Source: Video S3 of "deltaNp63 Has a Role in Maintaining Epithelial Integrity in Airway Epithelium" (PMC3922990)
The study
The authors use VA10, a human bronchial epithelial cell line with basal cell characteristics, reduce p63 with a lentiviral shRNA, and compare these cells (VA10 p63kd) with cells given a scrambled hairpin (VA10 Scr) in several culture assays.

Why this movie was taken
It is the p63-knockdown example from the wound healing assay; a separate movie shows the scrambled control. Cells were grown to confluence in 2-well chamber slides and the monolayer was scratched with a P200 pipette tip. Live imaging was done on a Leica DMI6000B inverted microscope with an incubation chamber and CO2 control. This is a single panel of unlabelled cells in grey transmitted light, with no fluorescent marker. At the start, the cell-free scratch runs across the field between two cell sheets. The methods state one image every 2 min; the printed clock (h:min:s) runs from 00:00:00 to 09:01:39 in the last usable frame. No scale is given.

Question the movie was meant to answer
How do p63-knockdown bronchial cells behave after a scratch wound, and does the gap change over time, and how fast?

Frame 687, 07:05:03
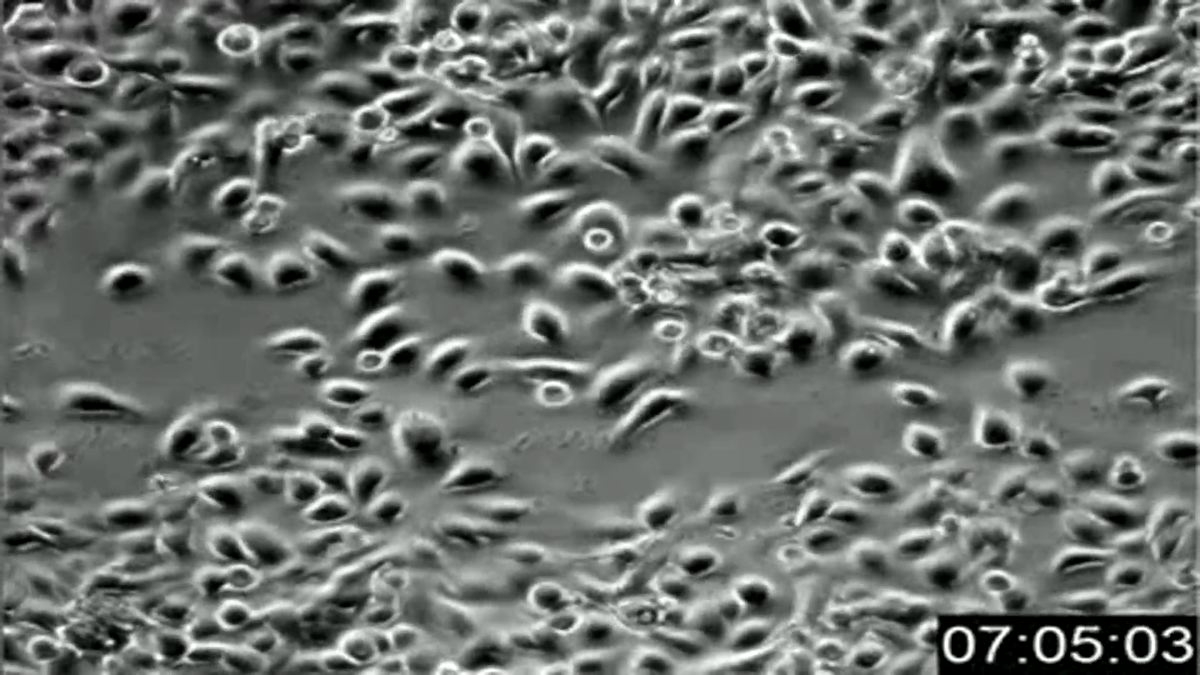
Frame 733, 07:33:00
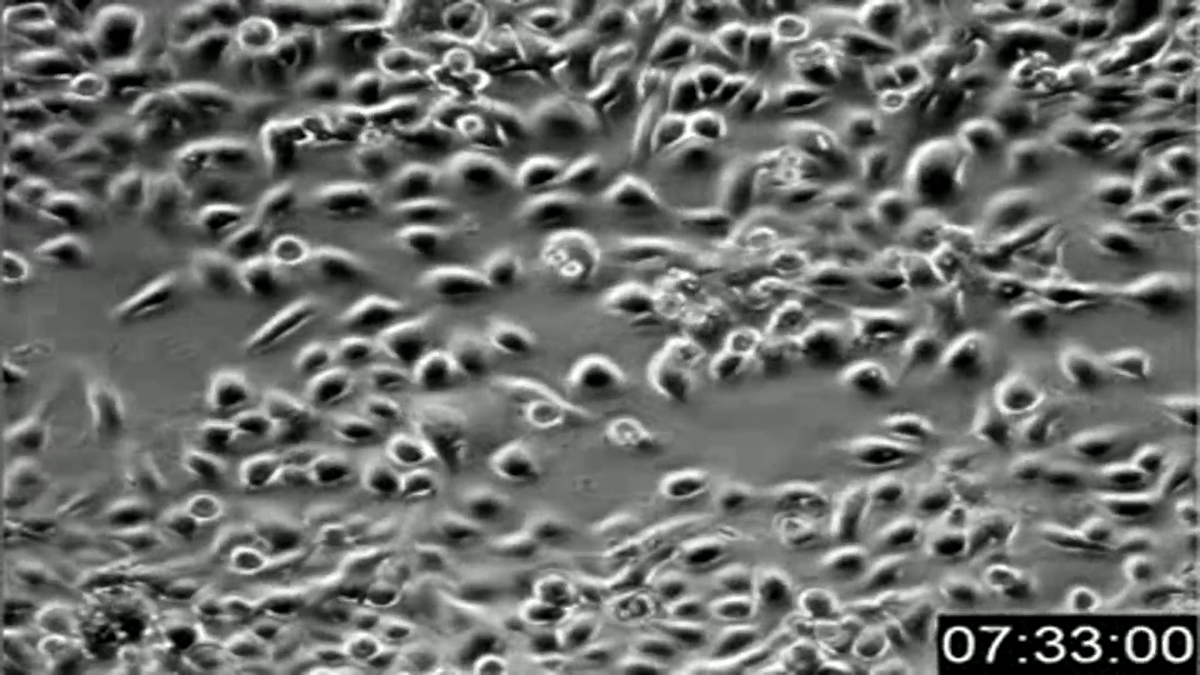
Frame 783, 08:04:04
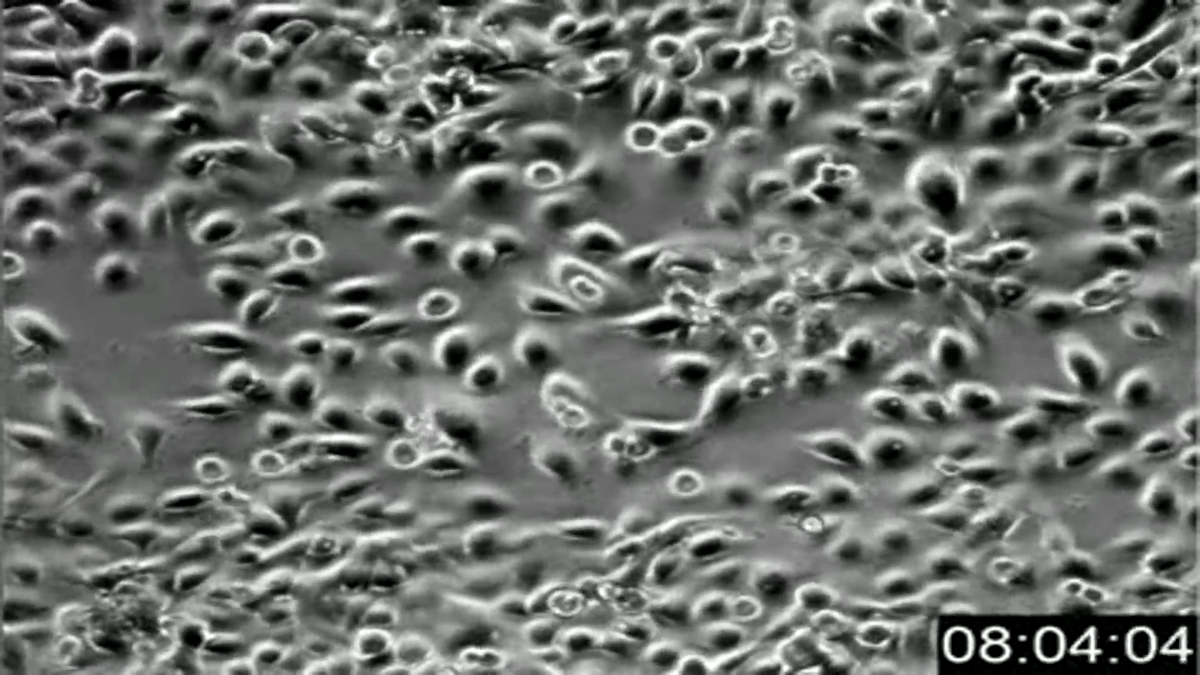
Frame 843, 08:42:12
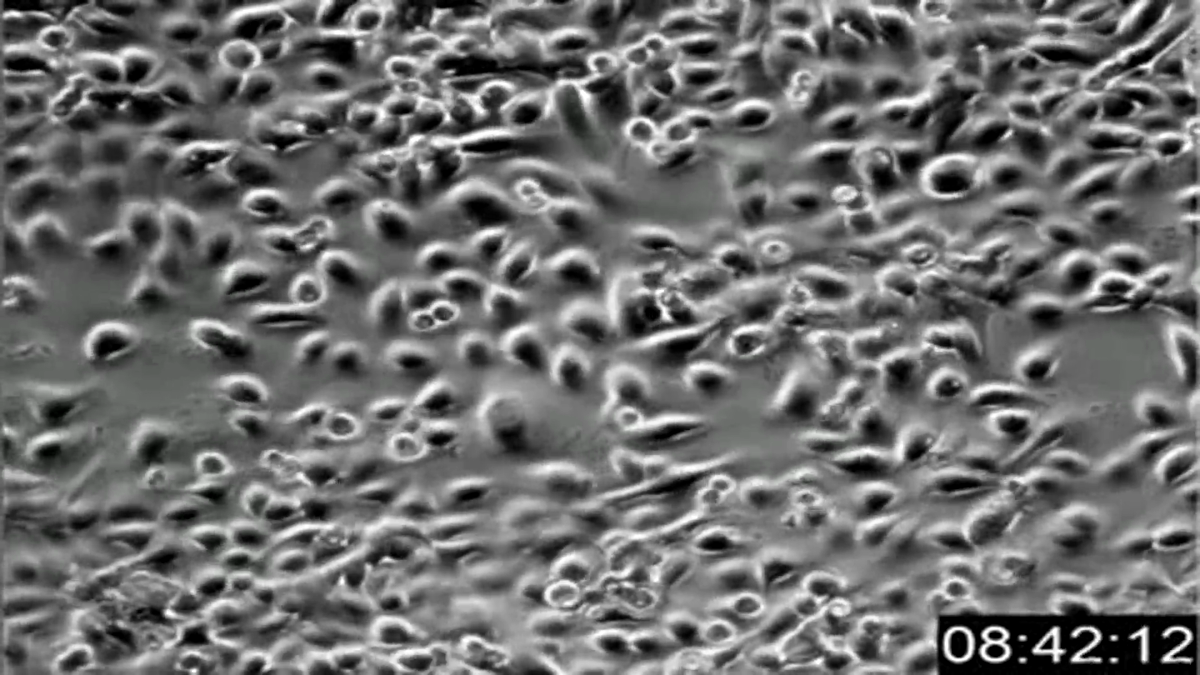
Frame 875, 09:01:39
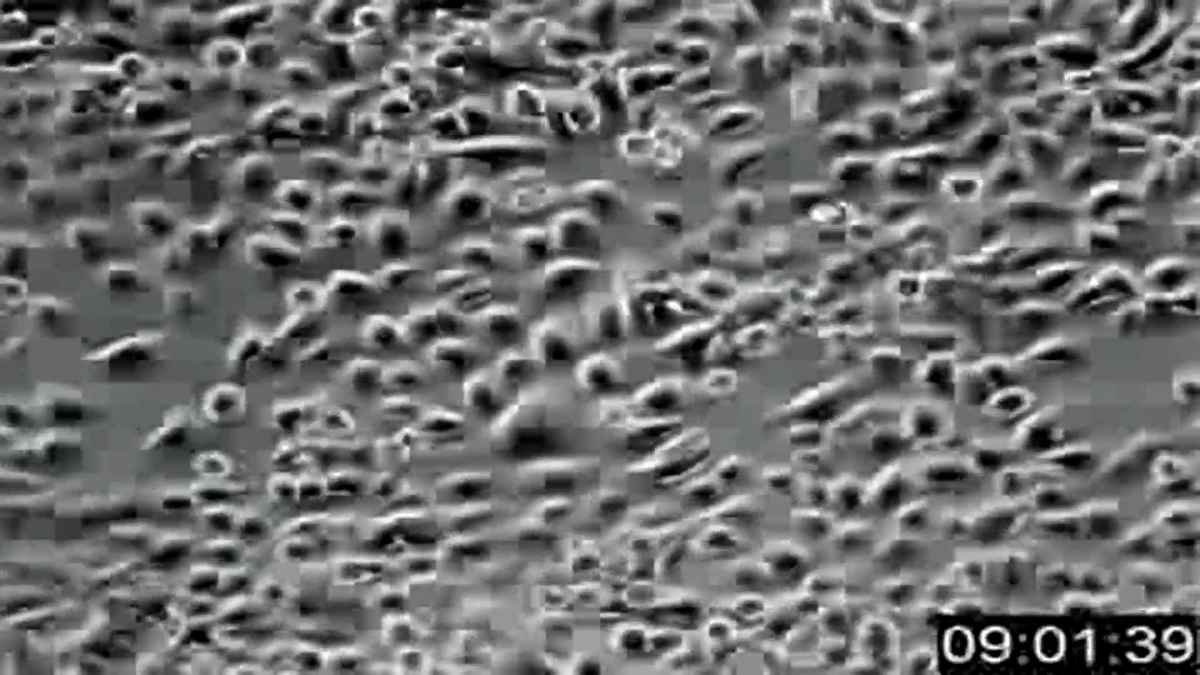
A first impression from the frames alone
A rounded cell may be wrapped by its thin neighbour: possible cell-in-cell entry caught live. Seen: the cell is bright and round beside a thin neighbour from about 6 h 57 min to 7 h 43 min. From about 7 h 59 min to 8 h 30 min, a bright lobed body lies inside a larger oval outline at the same site. By 8 h 35 min one body lies partly outside. Established: rounded epithelial cells, including mitotic or poorly attached ones, can enter neighbours (entosis), and some later escape. Inference: the sequence round cell, draped neighbour, enclosed body, partial exit fits entry and escape. Late division or overlap in projection fits almost as well. If real, it would be an outcome of weak substrate grip in knockdown cells that the wound assay was not designed to detect.

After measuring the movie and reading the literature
Round cell pinches in two beside its neighbour
The one round cell that seemed to be swallowed by its thin neighbour pinched into two lobes, as in cell division, before the neighbour curved around one side; whether it was ever enclosed, and whether the division finished, cannot be told from this movie.

What cannot be tested comes first: the movie has no DNA or membrane label and no depth, and the second daughter is lost. So whether the body was enclosed, and whether division finished, stay open. The report concerns one event.

The first reader saw a round cell, a draped neighbour, a lobed body inside an oval and a partial exit, and suggested that one cell had entered another. The images are real, but the key step lay between the stills. Followed in every second frame, the cell rounds up at about 6 h 50 min and stays round for about 50 min, with thin lines like retraction fibres. Near 7 h 45 min it elongates and pinches into a figure of eight. A test counting dark interiors enclosed by bright rims goes from one to two. It does the same in 4 of 4 other knockdown rings that visibly pinch, and stays at one in 10 of 11 frames of two rings that do not; it misses a third, larger ring. Only afterwards, near frames 773-783, does the neighbour curve around. The lobed body is best read as the two halves of a dividing cell. Mitosis is inferred from shape.

Was it then enclosed? Through frame 813 a second rim lies beyond the body in 2-5 of 16 directions, but this count is also low on a nested-looking control body, so it does not exclude enclosure. At 819-827 the outline looks nearly closed by eye; then one small round body lies outside. Overlap explains this most simply; brief engulfment and release remains possible.

Evidence against a completed division: the ridge between the lobes fades and is gone at 813, and another ring nearby also returns from two lobes to one. That is 2 of 5 scored knockdown divisions, hand-picked. Lobes clearly stayed separate in 2 of the other 4. Failed division is therefore a serious rival, given 0.15.

The scrambled control contains one similar scene, a round cell under an arc that splits. The scene is thus not confined to the knockdown, but rates were not compared, and links to p63 or weak grip are untested.

The source paper's text as read and its only wound figure report wound size, not single-cell events. The nearest known work is mitosis-driven entosis in Cdc42-depleted 16HBE bronchial cells, with enclosure proven by confocal and electron microscopy. If ordinary division with overlap is right (0.72), nothing new is left, and the finding scores low.

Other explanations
(a) Furrow regression (failed division) with the neighbour overlapping: about 0.15. For: the two cores become one at 805-813, and the upper ring also goes from two lobes (727-745) to one body by about 757, so 2 of the 5 scored knockdown divisions. Against: a septum can vanish in transmitted light when daughters tilt or overlap; nuclei are invisible; the five were not a random sample.
(b) Mitotic entosis, partial or brief, with release of a daughter: about 0.10. For: division beside a spread neighbour is the published setting; nearly closed outline at 819-827, one body outside afterwards. Against: second rim one-sided through 813; similar scene in the control. The rim count is a weak test, so this is not excluded.
(c) Entry of a non-dividing, poorly attached cell, the first reader's main idea: about 0.02. Against: the pinch at 755-763 precedes the wrapping.
(d) Compression artefact: about 0.01. Against: continuous over dozens of frames.

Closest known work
PMC5505699 (opened, passages read): mitosis-driven entosis in adherent Cdc42-depleted 16HBE bronchial cells. Same: bronchial epithelium, a dividing cell beside a spread neighbour. Different: enclosure proven there by confocal and electron microscopy, with Cdc42 depleted; here p63 is reduced and enclosure is unproven. Left as new if the main reading holds: nothing.
PMC9816111 (opened, passages read): entosis-like structures with longer mitosis and abnormal cytokinesis in Pals1-mutant mouse cortex; relevant to rivals (a) and (b).
PMC7614879 and PMC4696517 (abstracts only): retraction fibres and respreading; daughters returning after division under confinement.
PMC5057421 (abstract only): deltaNp63alpha expression lowers adhesion in breast cancer cells.
Searches for p63 with entosis or with cytokinesis failure gave no direct report; limited to titles and abstracts in PubMed Central.

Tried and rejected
Area segmentation worked for 675-705 and then failed when outlines touched. The core test replaced it; it also returns extra minima between cells, misses one large ring (0 of 6 frames) and is noisy in the control. Ridge counting does not separate nested-looking bodies from others reliably, so it is not used to exclude enclosure. Automated ring tracking (53 tracks knockdown, 48 control) caught many interphase outlines, so no rates or durations are compared. Side lead not pursued: the upper ring was tracked over a flat cell for 212 min (frames 381-723) before its two-lobed and then single form.

